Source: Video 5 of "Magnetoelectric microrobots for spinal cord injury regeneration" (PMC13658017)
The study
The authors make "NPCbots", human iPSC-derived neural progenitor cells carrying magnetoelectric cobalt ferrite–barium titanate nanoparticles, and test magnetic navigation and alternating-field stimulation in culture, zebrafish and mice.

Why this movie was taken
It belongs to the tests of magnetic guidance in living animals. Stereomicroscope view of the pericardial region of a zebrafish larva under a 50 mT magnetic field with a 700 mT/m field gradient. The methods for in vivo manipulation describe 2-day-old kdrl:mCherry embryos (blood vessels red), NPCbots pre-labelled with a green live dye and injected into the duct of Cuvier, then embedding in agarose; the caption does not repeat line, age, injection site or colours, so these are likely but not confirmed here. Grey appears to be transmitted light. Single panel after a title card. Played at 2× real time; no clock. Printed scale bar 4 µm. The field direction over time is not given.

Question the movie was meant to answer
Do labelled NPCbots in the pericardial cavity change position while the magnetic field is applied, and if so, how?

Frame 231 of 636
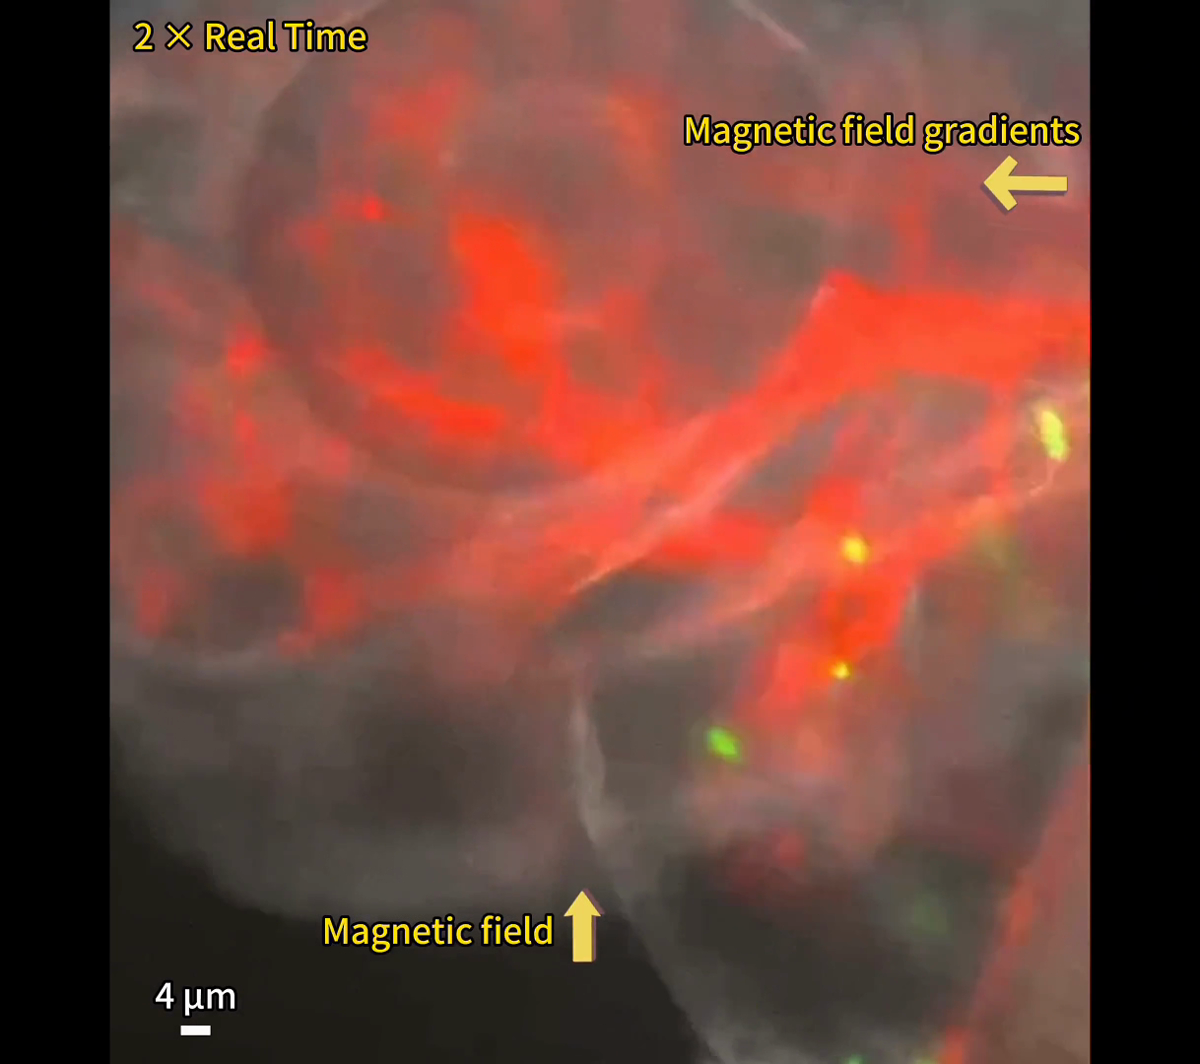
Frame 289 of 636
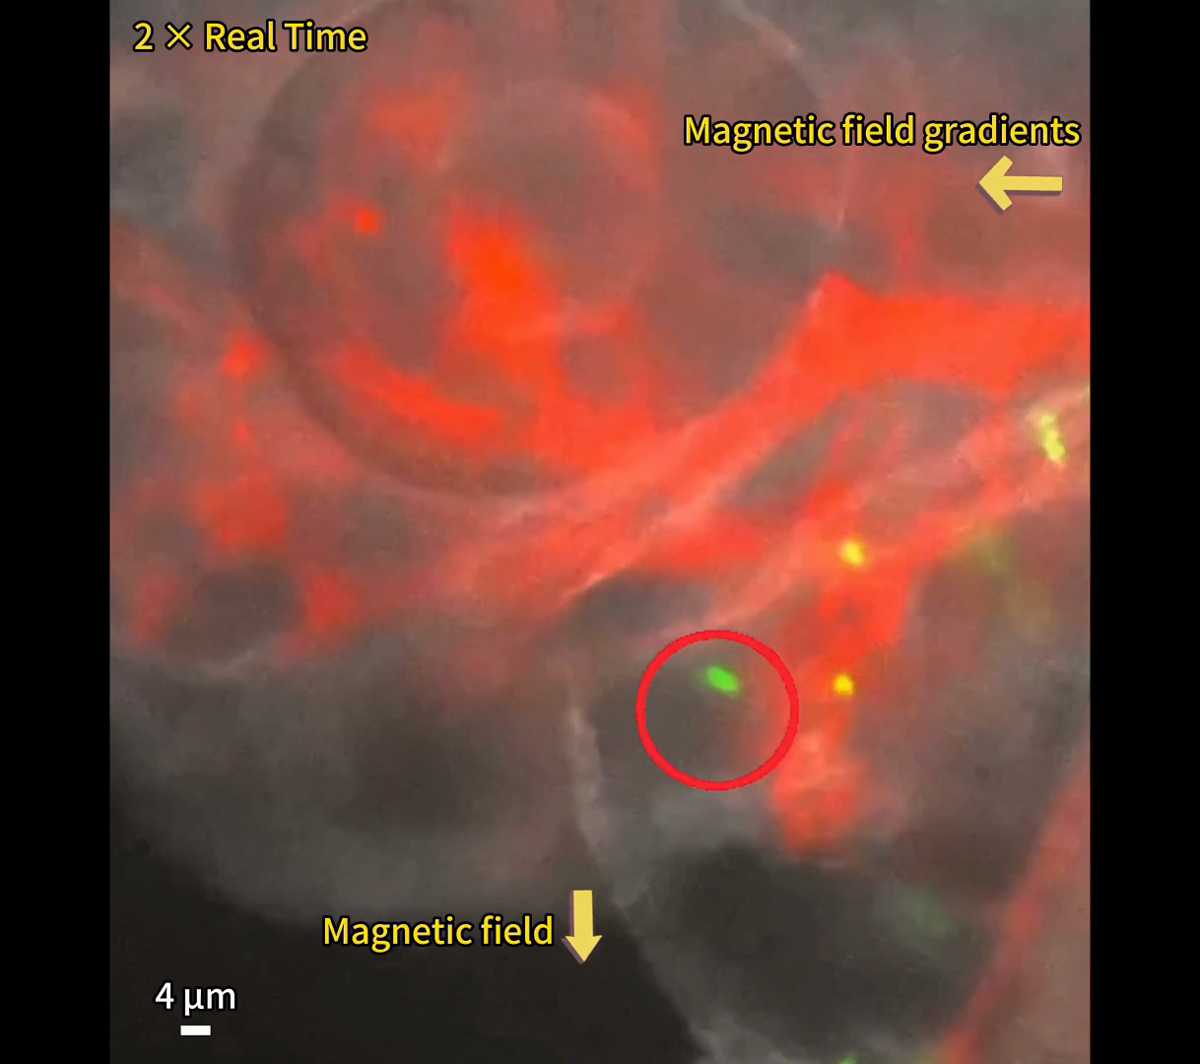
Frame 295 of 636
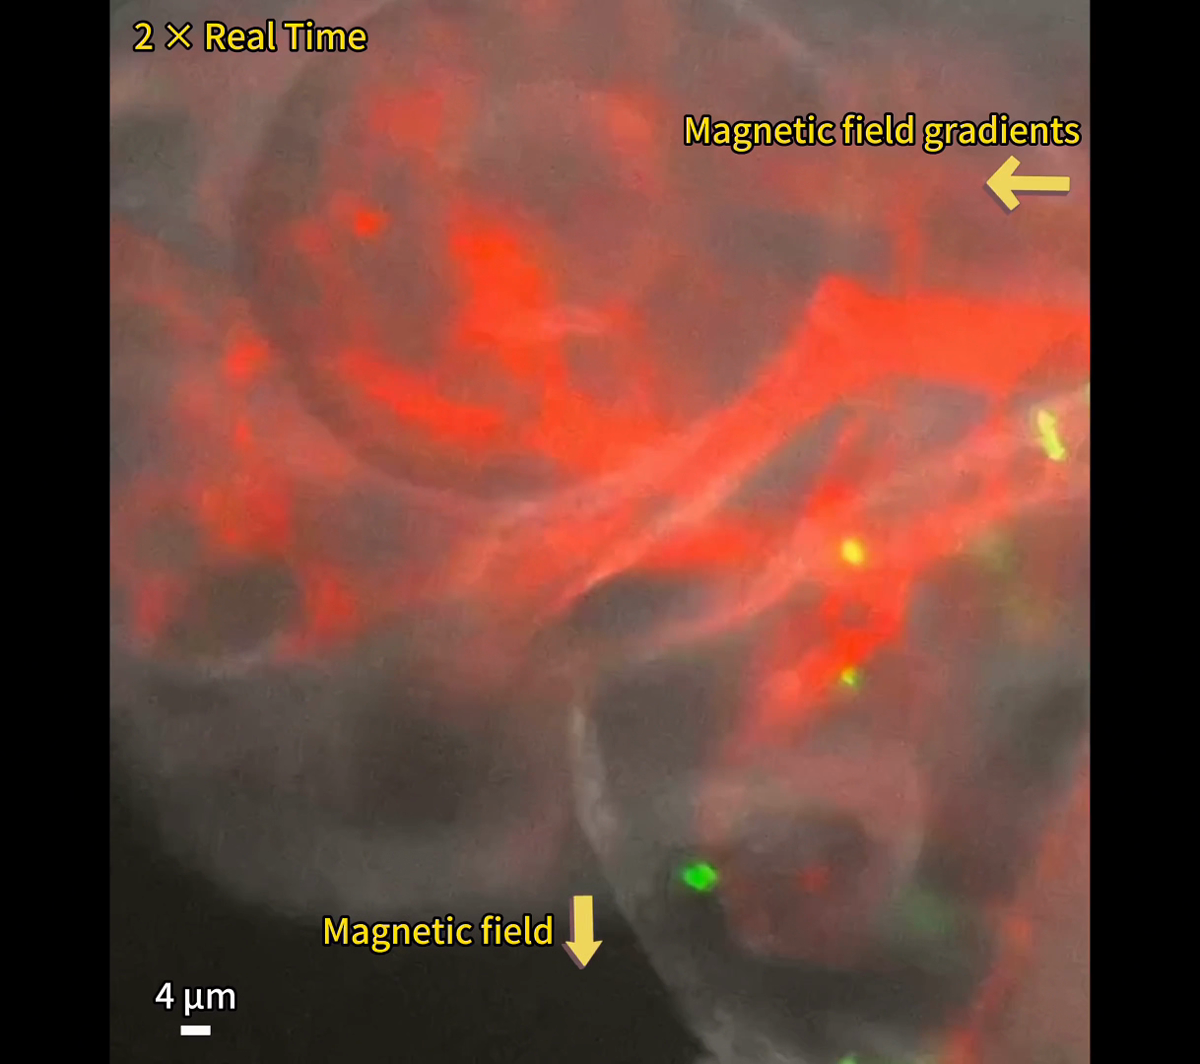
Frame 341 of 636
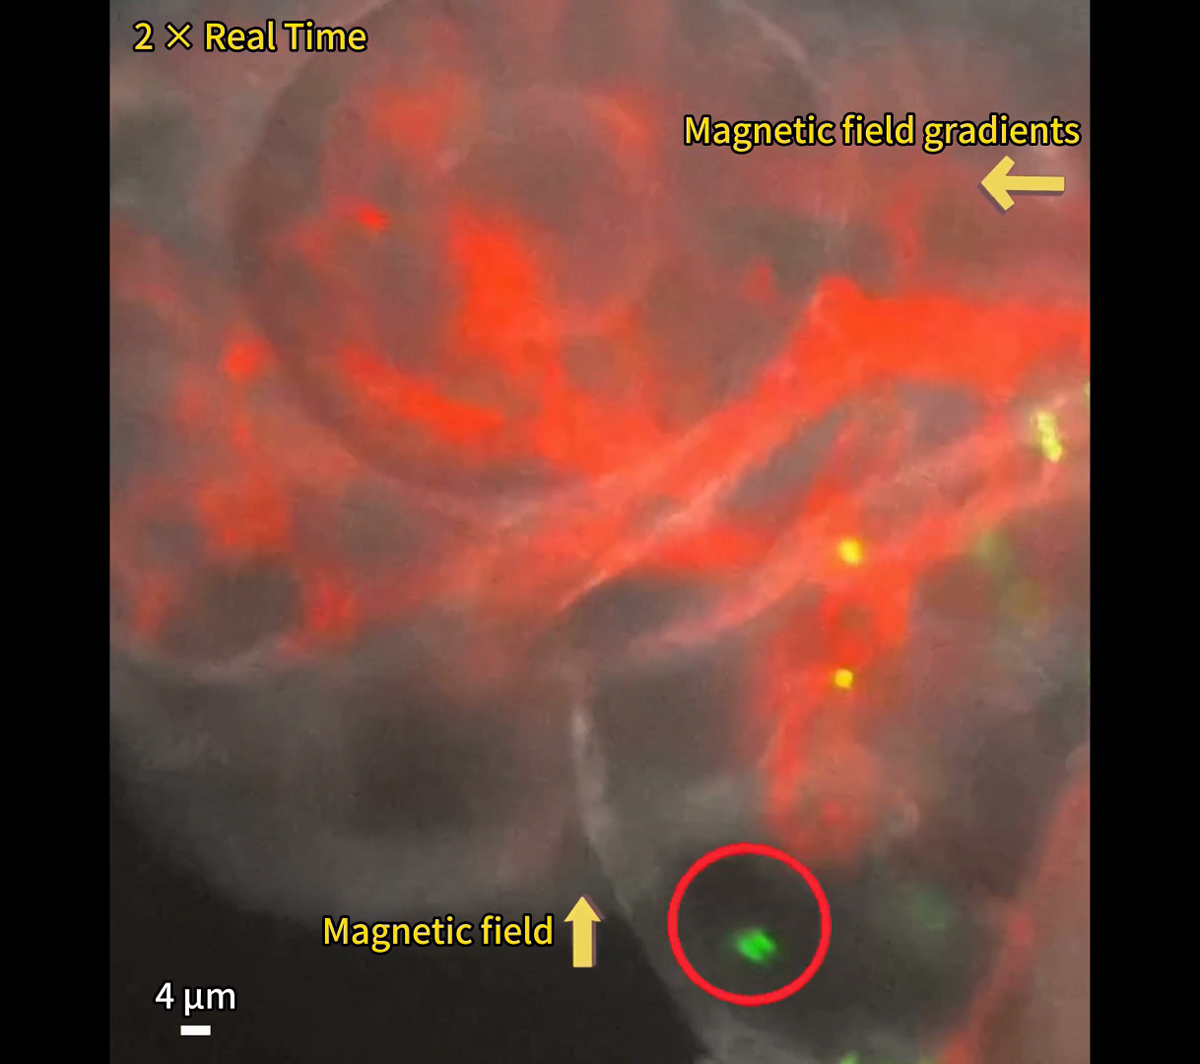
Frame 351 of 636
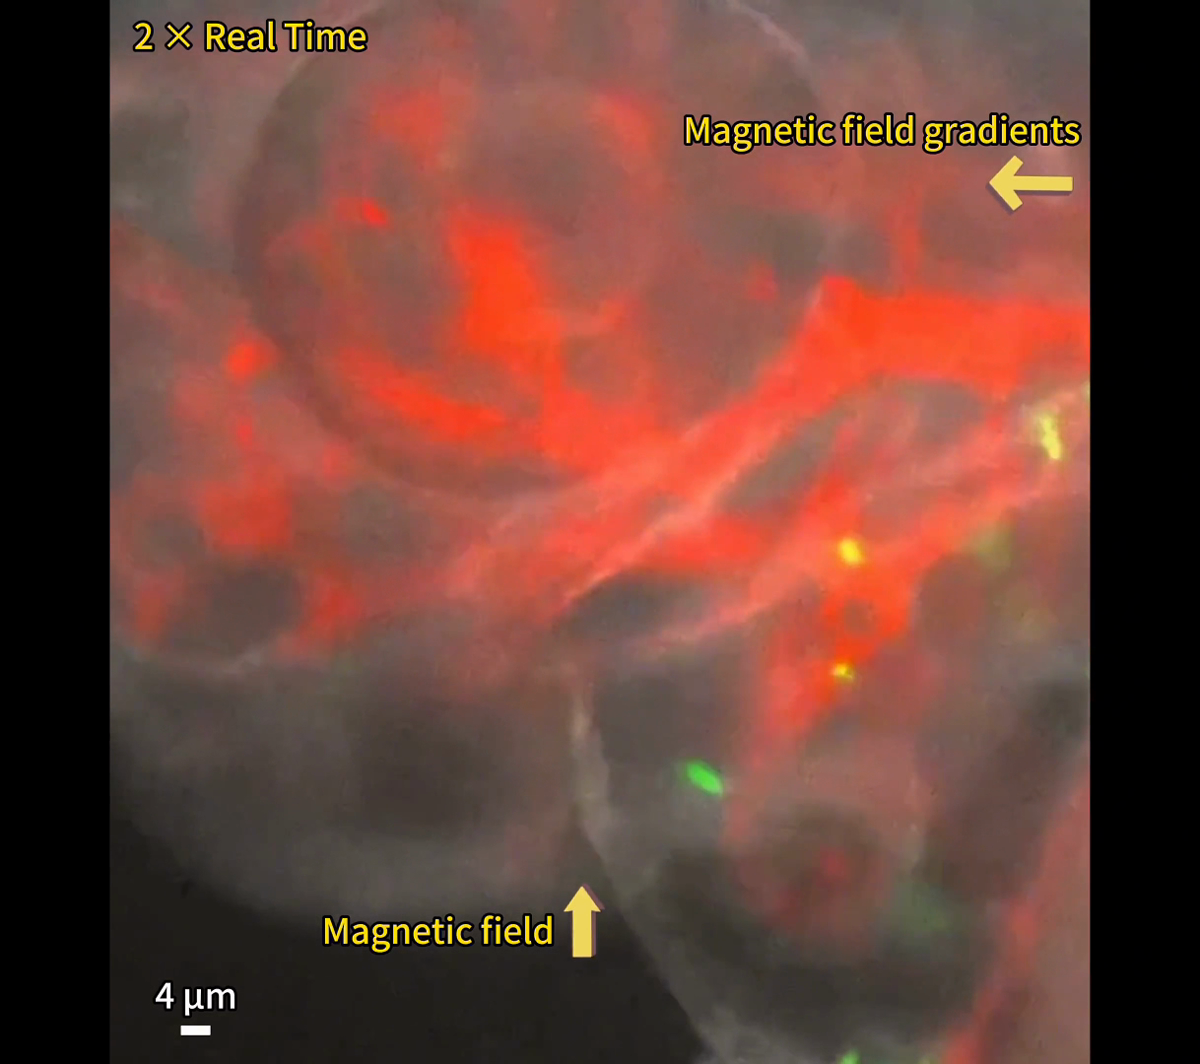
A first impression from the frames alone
Reversals follow the field arrow while the marked gradient stays perpendicular and constant. Seen: three dorsal and two ventral moves match the field arrow, each within one or two new images, while the gradient arrow points headward throughout. Net headward displacement is small and not cumulative. Established: force on a moment depends on moment and gradient together, and simple pulling of a field-aligned moment along a field-strength gradient would not reverse with field polarity. Inference: the drive is not a simple pull along the marked gradient. Candidates are a gradient component tied to polarity, a remanent moment, rolling in an unmarked rotating field, or the arrow being a steering command and not the static field vector.

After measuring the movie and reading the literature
Cell robots follow the steering arrow, not gradient
A magnetically loaded cell cluster beside one zebrafish larva's heart crossed the cavity five times out of five in the direction of the drawn field arrow while the drawn gradient arrow stayed put, which most likely means the field arrow shows a steering direction, although how the cluster was driven was not tested.

The mechanism cannot be tested here: there is no field record, no field-off period, and imaging too slow to see rotation. What can be counted is motion.

Beside the heart of one zebrafish larva, one bright green body, probably one or two magnetically loaded human progenitor cells, crossed the pericardial cavity five times. All five crossings went the way the drawn field arrow pointed, while the drawn gradient arrow stayed headward. Between flips the body rested. Headward shift was at most about 30 pixels and did not accumulate. The observation is confirmed for this body.

Several measurements weaken a tight link. The arrows are annotations: motion had already begun in the image where the first appears, and the body changed pose one image before the last flip. A similar move occurred with no arrow on screen. A second green body at the lower edge did not follow the arrow. The scale bar looks about threefold wrong.

The first reader's conclusion, that this is not a simple pull along the marked gradient, holds. The premise is too strong: if gradient components are held fixed while the field flips, the force on an aligned moment does reverse, and a divergence-free field with a headward gradient must have transverse components (inference).

The ordinary answer comes from the sister movies. In saline, with no gradient marked, 130 of 142 tracked spots moved with the arrow and none against, in four of four directions. There the arrow is simply the travel direction. In the aorta, travel matched the arrow in six of six states and the gradient marker was left in all 451 frames showing it, but rightward travel was always with blood flow and leftward always along the gradient, so that movie cannot separate the causes. The paper says its in vivo steering used a rotating field plus a compensatory gradient. The arrow is therefore most likely a heading command, about 70%. Steering of loaded stem cells by rotating fields on the same instrument is in print (PMC7615227).

Rolling as the drive here is less sure, about 45%. The caption drops 'rotating'; four of seven steps, at 440-620 pixels per second on an assumed playback rate, exceed the no-slip figure of about 296 for 3 Hz; the ventral pose was steady in 12 images. A static flipped field over fixed transverse gradients stays possible, roughly one in four to five. A field log would decide it. Otherwise this is the authors' own demonstration and its labelling, of low interest.

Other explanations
1. Static field flipped over fixed gradient components (about 25%, untested). Inference from magnetostatics: a moment aligned with B feels F=(m.grad)B, so F flips with B if the gradient components are held. div B=0 also means a leftward dBx/dx forces dBy/dy+dBz/dz=-dBx/dx, so a moment along y can be pushed along +/-y with little push along x. FOR: perpendicular, polarity-following, no headward build-up, fast steps, steady ventral pose, caption wording. AGAINST: Methods say rotating; Video 3 bodies follow the arrow with no gradient marked; components not reported.
2. Operator reversed the coil gradient, label left unchanged (about 10%). FOR: arrows are hand-drawn. AGAINST: not stated; not testable.
3. Pericardial fluid or heart push, arrows drawn to fit (about 12%). FOR: large moves without arrows (159-165), loose arrow timing (225, 403). AGAINST: rest for 4-9 images between crossings, crossing only around a flip, 5 of 5.
4. Remanent moment that does not turn (under 5%): force would not depend on a uniform field flip; a moment that turns with the field is rival 1.
5. Simple pull along the marked leftward gradient: rejected for this body; rest-to-rest motion is about 8-15 deg from vertical and reverses in all 4 flips after the first state.

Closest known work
Nearest: PMC7615227 (opened in passages): stem cells loaded with magnetic particles, steered by rotating fields on the same MFG100. Same: loaded cells, heading set by the field. Differs: in vitro, under 15 mT, no standing orthogonal gradient. Left as new: only that one body was shuttled across a live pericardial cavity at right angles to the marked gradient, which the source's own movie already shows.
PMC13658017 (source, opened): states rolling plus standing gradient in vivo; gives no pericardial trajectory or mechanism.
PMC9586970 (opened in passages): surface microrollers; slip coefficient 1 = pure rolling; a two-bead roller is included; differs in synthetic bodies and channels.
PMC13117987 (opened in passages): force from moment and full gradient matrix; millimetre robot.
PMC13414223 and PMC9865419 (opened in passages): three field plus five gradient components as separate inputs; no polarity reversal of this kind in the passages read.
PMC9321327 (abstract only): rolling two-sphere robots in a uniform rotating field.

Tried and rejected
Repeated-frame or splice artefact: duplicates and a freeze-frame exist, but crossings are between distinct images. View shift: large whole-image changes begin at 443 and run to 461, after the last crossing. Heartbeat locking: several images of rest between crossings; correlation about 0.5 only. Chain alignment as a static-versus-rotating test in Video 3: 87% and 78% of long axes within 30 deg of the arrow in up and down, but 33% and 41% in right and left; indecisive. First Video 3 drift analysis split by a flickering arrow detector and gave mixed short segments; replaced by one run per state. First Video 4 gradient-marker detector used the wrong box and found none; corrected version found left in 451/451, and its mirrored control flipped in 430/451. Absolute speeds dropped: scale bar doubtful, playback rate unknown. Pull strength from the 1 ng per cell dose dropped: uptake and magnetisation not given.

